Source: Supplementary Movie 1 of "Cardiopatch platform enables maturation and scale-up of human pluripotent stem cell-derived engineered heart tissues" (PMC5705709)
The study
The authors turn human induced pluripotent stem cells (hiPSCs) into cardiomyocytes (heart muscle cells) by modulating WNT signalling with small molecules, then embed them in a hydrogel to make heart tissue patches, which they test in culture and in animals.

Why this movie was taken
It shows the starting cells before they go into patches. They are live hiPSC-derived cardiomyocytes, apparently of the DU11 line, at about day 15 of differentiation. From day 10 to 12 they were kept in glucose-free, lactate-containing medium (metabolic selection, meant to remove cells that are not cardiomyocytes), then dissociated and replated on Matrigel-coated dishes. There is one grayscale panel. It looks like phase-contrast transmitted light, though the paper does not say so, and no fluorescent marker is described. The stated scale bar is 100 µm, but none is visible in the first and last frames. The description mentions several views; those two frames show the same field. No clock is printed and the frame interval is not given.

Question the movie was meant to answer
How do the living cells look and behave after selection and replating?

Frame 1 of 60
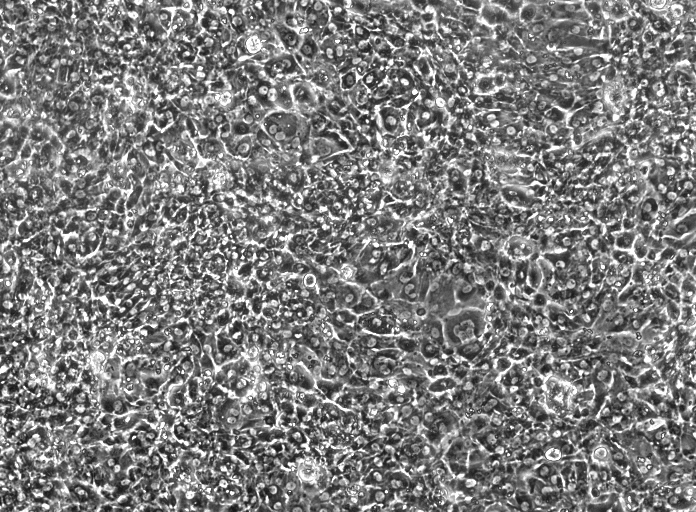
These human cardiomyocytes have reattached after selection and replating and knitted themselves into a nearly continuous sheet, the arrangement they need to work as a tissue. Lactate selection exploits metabolism: cardiomyocytes can oxidise lactate for ATP, whereas most other cells starve without glucose. In other hiPSC-derived cultures, such immature cardiomyocytes fire spontaneously. Membrane depolarisation opens L-type calcium channels, cytosolic calcium rises, sarcomeres shorten, and calcium removal lets them relax; gap junctions pass the excitation between neighbours, so a connected sheet can beat together. The movie can test whether these cells contract, and whether they do so in concert.

Most cells are small and tightly packed, with rounded nuclei, often with visible nucleoli, in dense cytoplasm, and bright phase edges mark thick, closely apposed cell margins. Local groups are elongated side by side, but the sheet has no common axis, as expected on Matrigel without imposed alignment. A few cells are much larger and flatter, one with a lobed or clustered nucleus; they may be polyploid or multinucleated cardiomyocytes, or surviving non-myocytes, and shape alone cannot decide. Scattered refractile round bodies are probably dead or poorly attached cells. A single frame cannot show beating, and neither sarcomeres nor gap junctions are resolved.

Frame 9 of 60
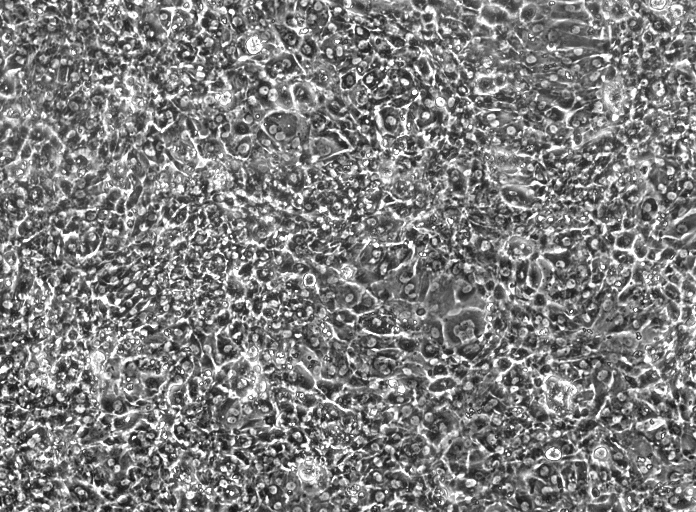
The sheet rests for most of this interval and then probably begins to contract at its end. From frame 1 to about frame 8 the cells hold position, as expected of relaxed myocytes with low cytosolic calcium and few crossbridges engaged. Between frames 8 and 9 many nuclei and margins start to shift at once, and the average displacement from the resting position roughly triples. The shift is still tiny, far below a nuclear width, so it is easily missed by eye.

A change this abrupt after steady stillness is too fast for crawling or spreading. The onset of crossbridge shortening is the likeliest cause, triggered by membrane depolarisation and calcium entry, though neither is reported here. The cells move in different local directions, so the whole field has not simply slid. No cell divides or detaches, so attachment to the Matrigel and to neighbours holds. Whether this is a beat depends on whether the cells go on shortening and then return.

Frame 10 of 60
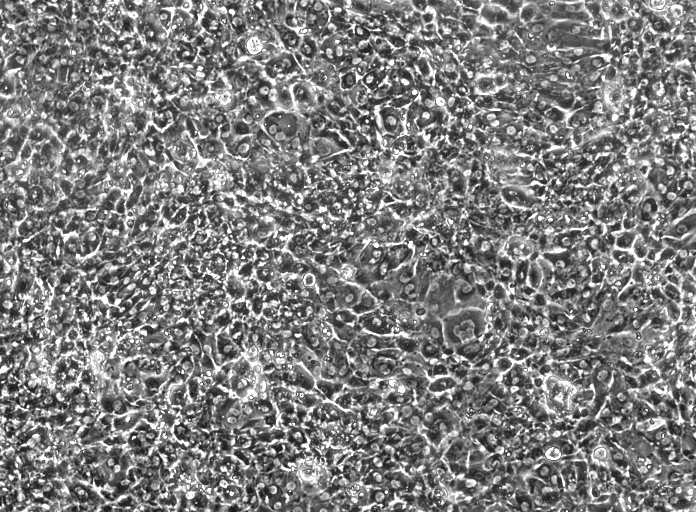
The sheet keeps contracting across this single step, and displacement from rest grows by more than half over frame 9. The cell with the dark perinuclear ring is being drawn sideways, and the paired elongated cells and the loosely attached round bodies also start to move. The lobed nucleus of the large flat cell has not visibly moved. The shifts remain a small fraction of a nuclear width and need comparison with the resting frames to be seen.

The pulls point in different directions from patch to patch and nearly cancel over the field. That is what a sheet without a common axis should do when many of its cells shorten together, since each cell pulls along its own myofibrils against neighbours and substrate. A slide of the dish would carry everything the same way. Movement in many separate regions within two frames suggests shared excitation, probably through gap junctions, although mechanical tugging between neighbours would contribute.

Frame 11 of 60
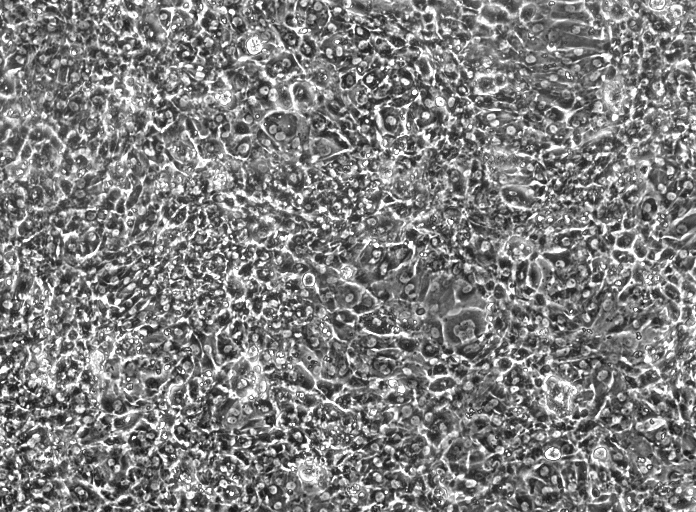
The contraction continues to build, with the average displacement from rest now more than twice that at frame 9. The region around the cell with the dark perinuclear ring moves strongly, and so do the small packed cells around the ring-like round body. The elongated side-by-side cells and the large flat cell with the lobed nucleus move less, and the flat binucleate-looking cell least among them.

This uneven response is informative. Cells joined in one sheet cannot all shorten freely, because the dish holds the sheet at fixed overall size. Stronger or earlier cells shorten and stretch weaker or later neighbours. In other hiPSC-cardiomyocyte monolayers on rigid surfaces, adjacent regions also show different contraction profiles despite identical action potentials (PMC9299844). The flat cells may move little because they are weakly contractile, non-myocytes, or spread firmly on the Matrigel; the movie cannot separate these.

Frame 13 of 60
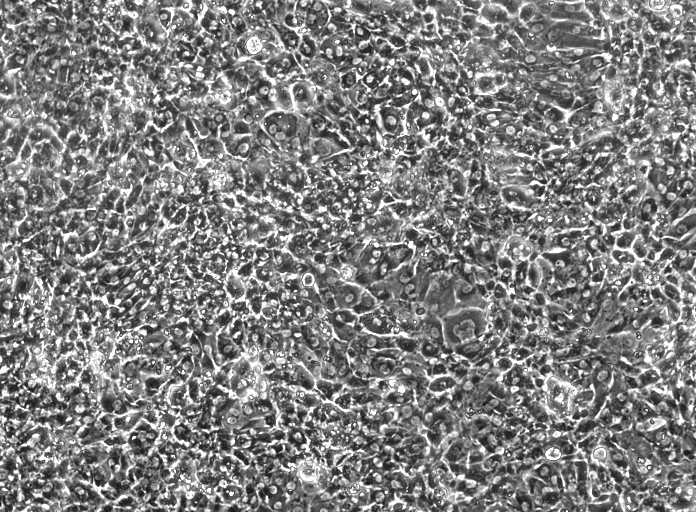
The whole sheet is contracting, and the pull is still growing though more slowly than at its start. The cell with the dark perinuclear ring is clearly displaced and the margin above it changes outline, but this is no isolated patch. The small cells around the ring-like round body have moved farther, and the elongated side-by-side cells, the large oval cell and the vacuolated-looking round cell are also displaced from rest.

Phase contrast changes across the sheet too: margins broaden and brighten, and much of the change in appearance cannot be explained by sideways shift alone. Cells that shorten at constant volume must thicken, which would alter phase contrast in this way. The slowing fits force approaching its limit as cells work against neighbours and Matrigel. The multidirectional displacement and unchanged sharpness make a whole-field focus change a poor explanation.

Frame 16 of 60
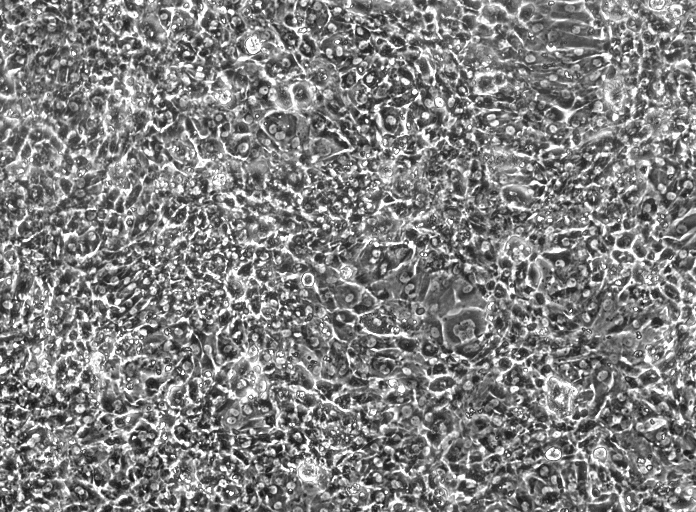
The contraction reaches its peak, with displacement levelling off at about frames 15 to 16. The cells took roughly seven frames to shorten from rest to this plateau. Round bodies that should be carried along if the cells beneath them shortened are in fact carried: the ring-like one has moved farthest among the structures followed, by about a fifth of a nuclear width. Cell margins are broader and brighter than at rest, and dark cell bodies among the packed small cells stand out more.

The tissue now consists of patches drawn together next to patches pulled apart, each by a few per cent in area, with almost no net change over the field. The stronger cells are probably shortening at the expense of weaker neighbours while the Matrigel-coated dish fixes overall length. The plateau suggests that active force balances the load from neighbours and adhesion. Only relaxation can show that this is a complete beat.

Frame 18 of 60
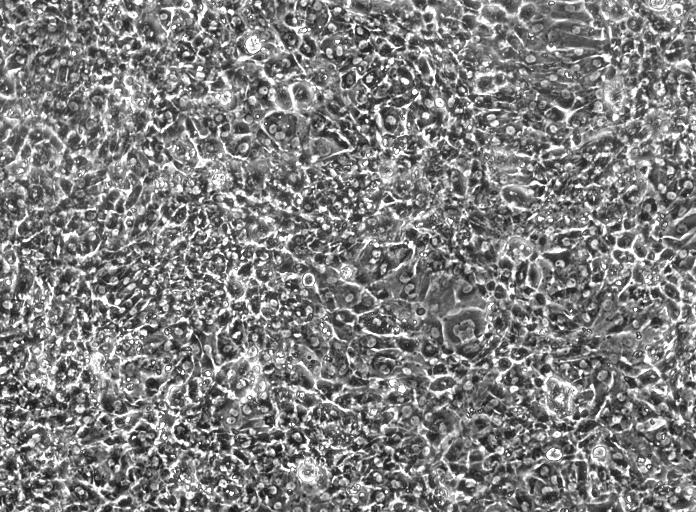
The sheet has begun to relax. The cells leave the contracted plateau slowly in the first step and faster in the second, and by frame 18 displacement has fallen to about two thirds of its peak. Above the large flat cells, the margins and dark cell bodies that changed during the contraction are changing back toward their resting look, while the lobed nucleus barely moves.

Recovery implies that crossbridges are detaching as calcium is pumped back into stores or out of the cell, while stretched neighbours and adhesions spring back. The return is not a simple reversal. The flat binucleate-looking cell is displaced slightly farther now than at the peak, and a refractile body near it has moved past its resting place to the other side. Neighbours therefore appear to release at different times, so a weakly active or late cell can be dragged after others let go. This makes the earlier change a reversible twitch.

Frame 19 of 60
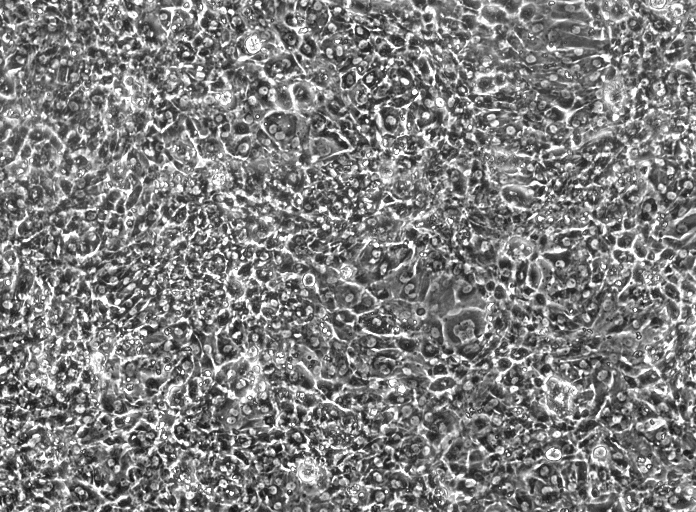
Relaxation is in full course, and displacement drops in this single step from about two thirds to about two fifths of its peak. Nuclei and margins in the elongated side-by-side group, the large oval cell and the packed cells beyond the flat patch are all moving back toward their resting positions. The small contrast shifts inside the oval cell belong to this recovery.

The speed of the fall matches the fastest part of the contraction. Calcium removal would let crossbridges detach, and elastic tension in stretched neighbours and in the adhesions would help pull the cells back. The sheet does not retrace its path: at similar average displacement, individual cells sit in places different from those they occupied on the way up. That fits cells differing in when they activate and release, as expected in a population of immature cardiomyocytes, though the movie does not show what sets those differences.

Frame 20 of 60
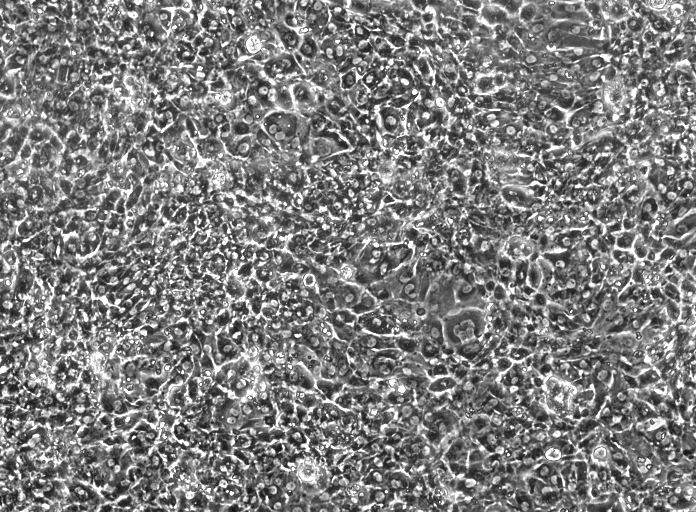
The sheet is still relaxing, with about a quarter of the peak displacement left. The cells around the dark perinuclear ring, the elongated side-by-side group, the vacuolated-looking round cell and the large oval cell are all close to their resting positions. The packed small cells near the ring-like round body have the farthest left to go, having moved most during the contraction.

The step is smaller than the previous one, so the fast phase of recovery is ending. Most crossbridges have probably released, and the remaining displacement may reflect cells whose calcium falls later or viscous creep of the sheet and its adhesions. The cells return to the same neighbours and places, so the pull was elastic and left attachment intact. Rise, plateau and fall together amount to one contraction and relaxation of the sheet.

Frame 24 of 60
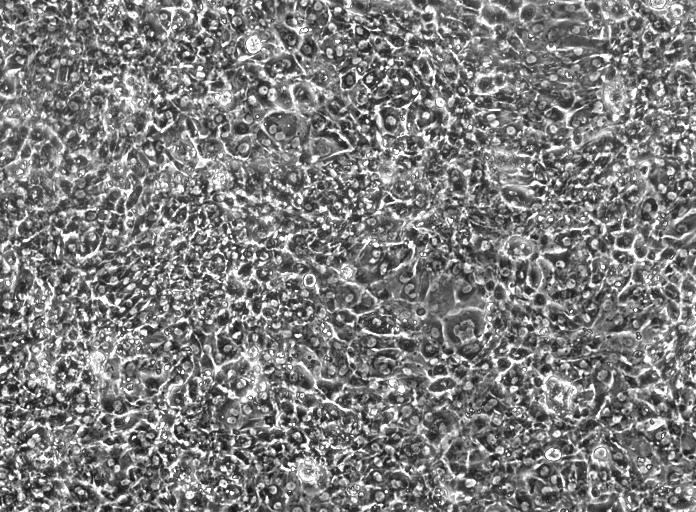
The sheet finishes the fast part of its relaxation and settles near rest, with displacement falling from about a quarter to about a tenth of its peak. In the packed region away from the large flat cells, the bright wedge-shaped junction, the refractile cluster and the spindle-shaped cells regain nearly their resting places. The remaining movement is slow and too small to see directly between frames.

A fast fall followed by a slow tail is what relaxing muscle would give: most crossbridges detach quickly as calcium is cleared, then residual tension and the viscous parts of the sheet and Matrigel relax more gradually. The active phase, from first movement to near-rest, has taken about 13 frames. Its real duration and any beat rate need the frame interval. One twitch shows that the sheet contracts, but not yet that it does so repeatedly.

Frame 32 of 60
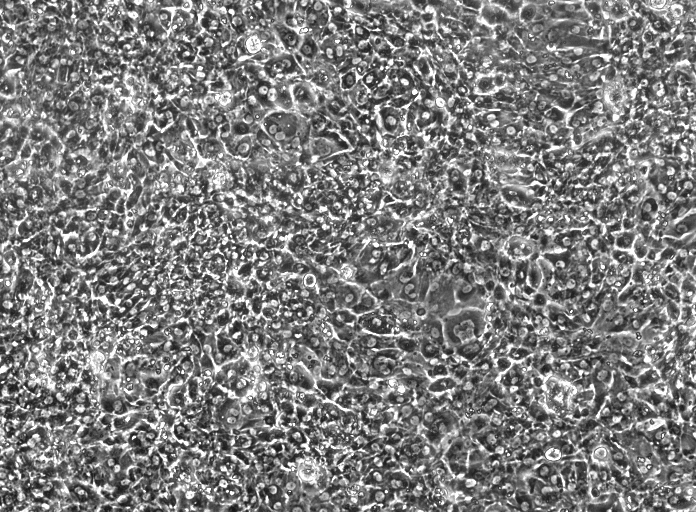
The sheet rests between contractions. The thin fan-shaped flat cell, the paired elongated cells and the refractile cluster keep their spacing around the cell with the lobed nucleus, and frame 32 closely matches the sheet before its contraction. A very slow residual recovery continues, from about a tenth of the peak displacement to about a twentieth, and ordinary frame-to-frame variation hides it.

This is the quiet phase in which calcium has been cleared, few crossbridges pull, and the membrane of a spontaneously active cell would be drifting back toward threshold. The movie reports only the mechanical side of this, so electrical recovery is inferred. The close return to the starting arrangement shows that the earlier contraction left no lasting rearrangement: junctions and adhesions stretched and recovered. Whether another contraction follows, and when, is still open.

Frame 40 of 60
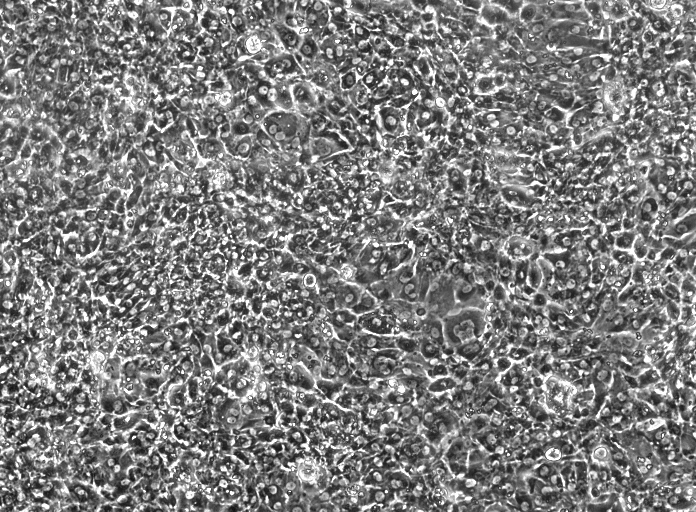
The sheet remains at rest throughout this interval. Beside the cell with the lobed nucleus, the paired elongated cells, the dark-bordered round cell and the refractile cluster keep their outlines and spacing, and the last of the slow recovery fades until the cells lie almost exactly where they began.

After one contraction and a long quiet phase, this looks like diastole: crossbridges largely detached and low resting tension shared by neighbours and Matrigel. No cell spreads, migrates or rounds up, so adhesion bears repeated loading without visible loss. The rest has now lasted longer than the contraction and relaxation together, as would be expected of spontaneously active immature cardiomyocytes. A single contraction cannot show whether they fire regularly.

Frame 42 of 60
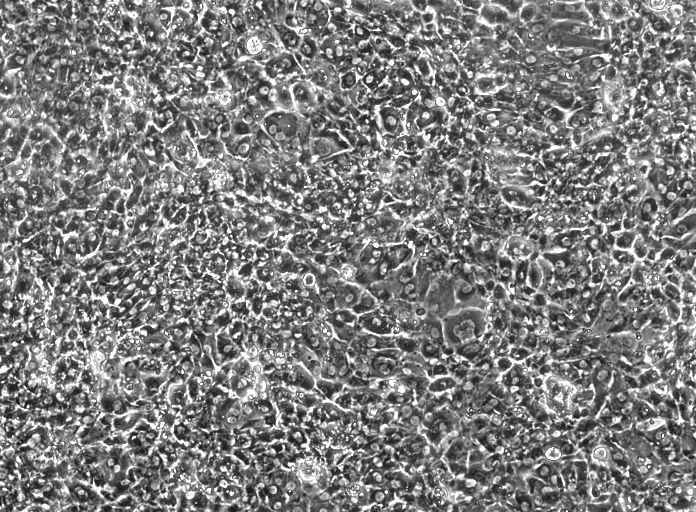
The sheet is starting a second contraction. After the long rest, cells begin to move in the first step and shift clearly in the second, with many margins and nuclei displaced together. The small spindle-shaped cells, the cells around the refractile cluster and the cell with the dark perinuclear ring are among those moving, while the flat binucleate-looking cell lags and the lobed nucleus stays nearly still. The ring-like round body is carried along with its neighbours.

The start is as abrupt as at frames 9 and 10, and cells move in the same local directions as then. Renewed depolarisation and calcium entry across many cells would produce it. Near-simultaneous movement in distant patches suits excitation passing through gap junctions, though the movie reports neither voltage nor calcium. The onset comes about 32 frames after the first, which gives one beat interval.

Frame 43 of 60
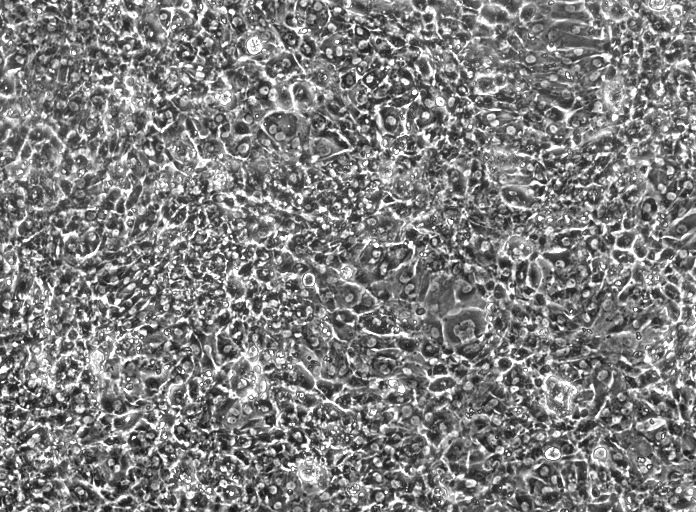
The second contraction builds quickly, with displacement from rest nearly doubling in this step. The packed small cells and the cells around the dark perinuclear ring lead in distance moved. The elongated side-by-side cells and the flat cell with the lobed nucleus are displaced less, and the binucleate-looking flat cell least. The pattern closely repeats that at frame 11, down to which patches move most.

That repeatability argues that each patch has its own characteristic timing and strength, set by its cells and their attachments rather than by chance. If shared excitation reaches them all, local differences in calcium, myofibril content or adhesion would decide which cells shorten and which are stretched. Matching directions of pull on two occasions are difficult to attribute to compression or focus drift.

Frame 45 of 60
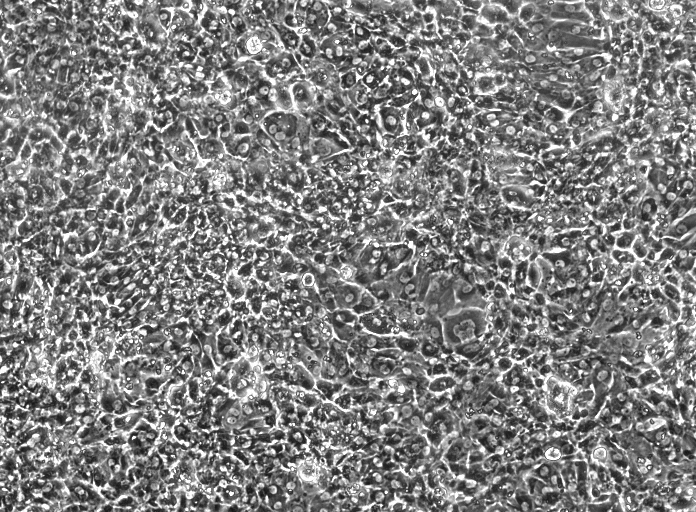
The whole sheet continues its second contraction and nears its full pull. The cell with the dark perinuclear ring is displaced again and the margin above it changes as at frame 13, but most of the sheet moves too: the packed small cells farthest, then the elongated side-by-side cells and the flat patch, with the binucleate-looking cell again behind.

Each step adds less displacement than the one before, which fits active force coming into balance with the load from neighbours and Matrigel. The region around the dark ring has already reached its full displacement while others are still gaining, so the timing is coordinated but not identical across the sheet. Early cells probably finish shortening while later ones are still developing force.

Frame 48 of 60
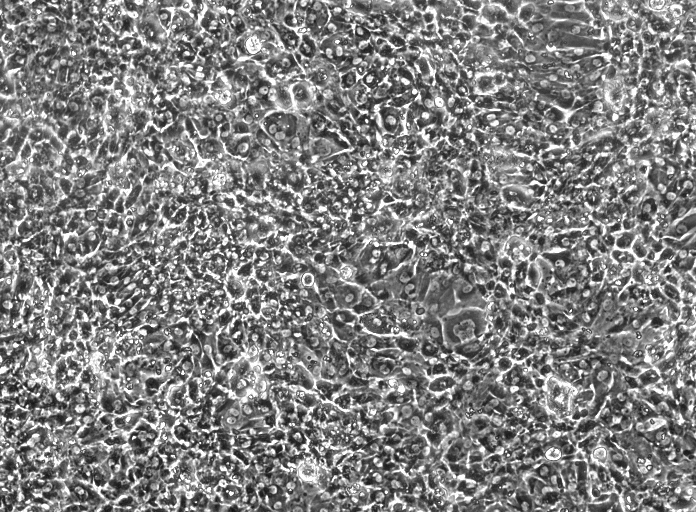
The second contraction reaches its peak at about frames 47 to 48. The packed cells between the binucleate-looking flat cell and the ring-like round body show broader, brighter margins and more distinct dark bodies, and the round body is carried to nearly the same displaced position as at frame 16. The triangular cell beside the binucleate one keeps its outline.

The contracted sheet matches the first peak closely, patch for patch, with the same areas drawn together and the same areas stretched. Repeating the same deformation means the cells pull through stable junctions and adhesions. Cells shortening at constant volume should thicken, which probably accounts for the change in phase contrast that sideways movement cannot explain. The two peaks lie about 32 frames apart, so the sheet beats, although one interval cannot show that the rhythm is regular.

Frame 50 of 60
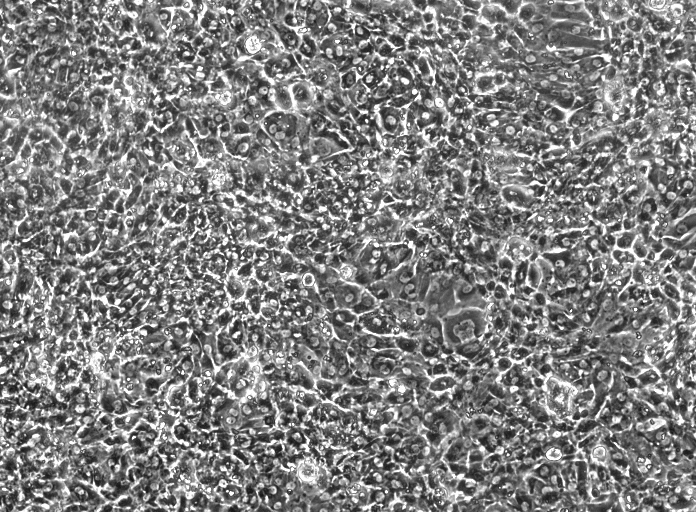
The sheet has started to relax from its second contraction. The cells barely leave the plateau in the first step, then fall back faster in the second, to about three quarters of the peak displacement. Margins and dark cell bodies around the large flat cells begin to change back toward their resting look, as they did at frame 18.

The same features accompany this release as the first. The flat binucleate-looking cell is displaced slightly farther than at the peak, and the refractile body near it has swung to the opposite side of its resting place. Cells therefore let go in a reproducible order, with some dragged by neighbours that are still pulling after others have released. Calcium removal and crossbridge detachment would drive this, helped by elastic recoil of stretched cells and adhesions.

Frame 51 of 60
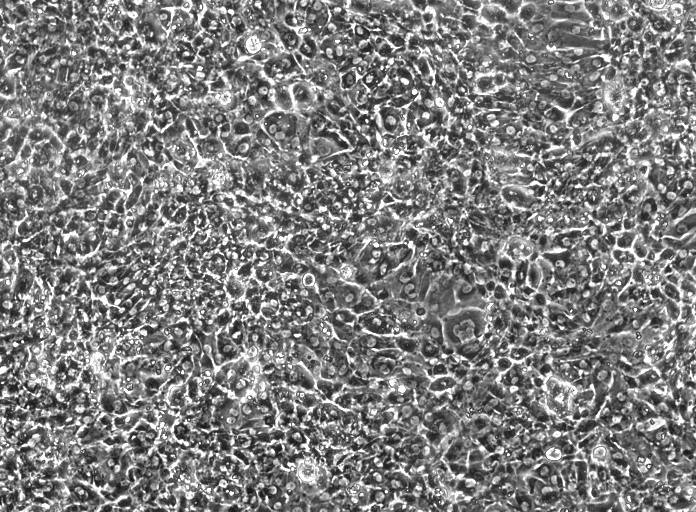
Relaxation is at its fastest, and displacement drops in this single step from about three quarters to about half of its peak. The elongated side-by-side cells, the large oval cell and the paired elongated cells are all returning toward their resting positions, though each moves too little to be obvious from one frame to the next.

As in the first beat, the sheet passes through positions on the way down that differ from those on the way up. A single elastic body driven by one uniform force would retrace its path. The difference points to cells that shorten and release at different times while pulling on one another. In other monolayers on rigid surfaces, such complex motion occurs despite uniform action potentials and has been attributed to uneven adhesion and cell-to-cell differences in function (PMC9299844).

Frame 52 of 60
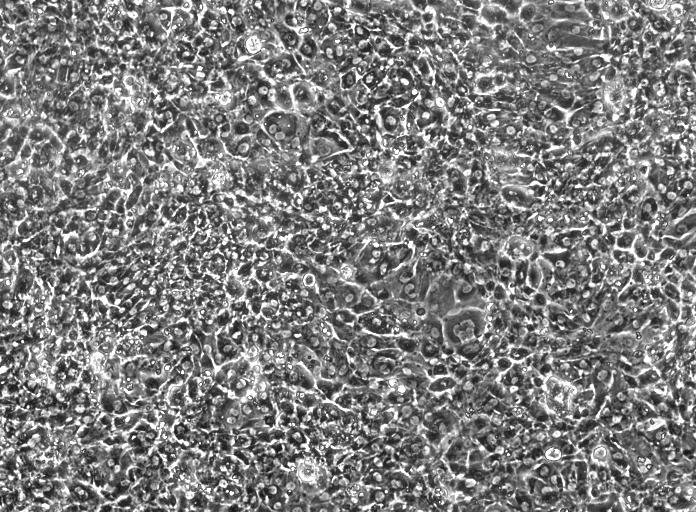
The whole sheet keeps relaxing, and a little over a quarter of the peak displacement remains. The dark zone around its nucleus and the bright margin above it shift as that cell settles back, but this is part of a general return: the elongated side-by-side cells, the large oval cell and the paired elongated cells are close to their resting places too. The packed small cells near the ring-like round body are still the farthest from rest.

The changes at the dark-ringed cell at frames 13 and 45 came as it was being pulled, and this one comes as it is released. Its perinuclear ring makes small movements easy to see, so it appears more active than cells with less distinctive outlines. The slowing recovery suggests that most crossbridges have detached, leaving late cells and viscous recoil.

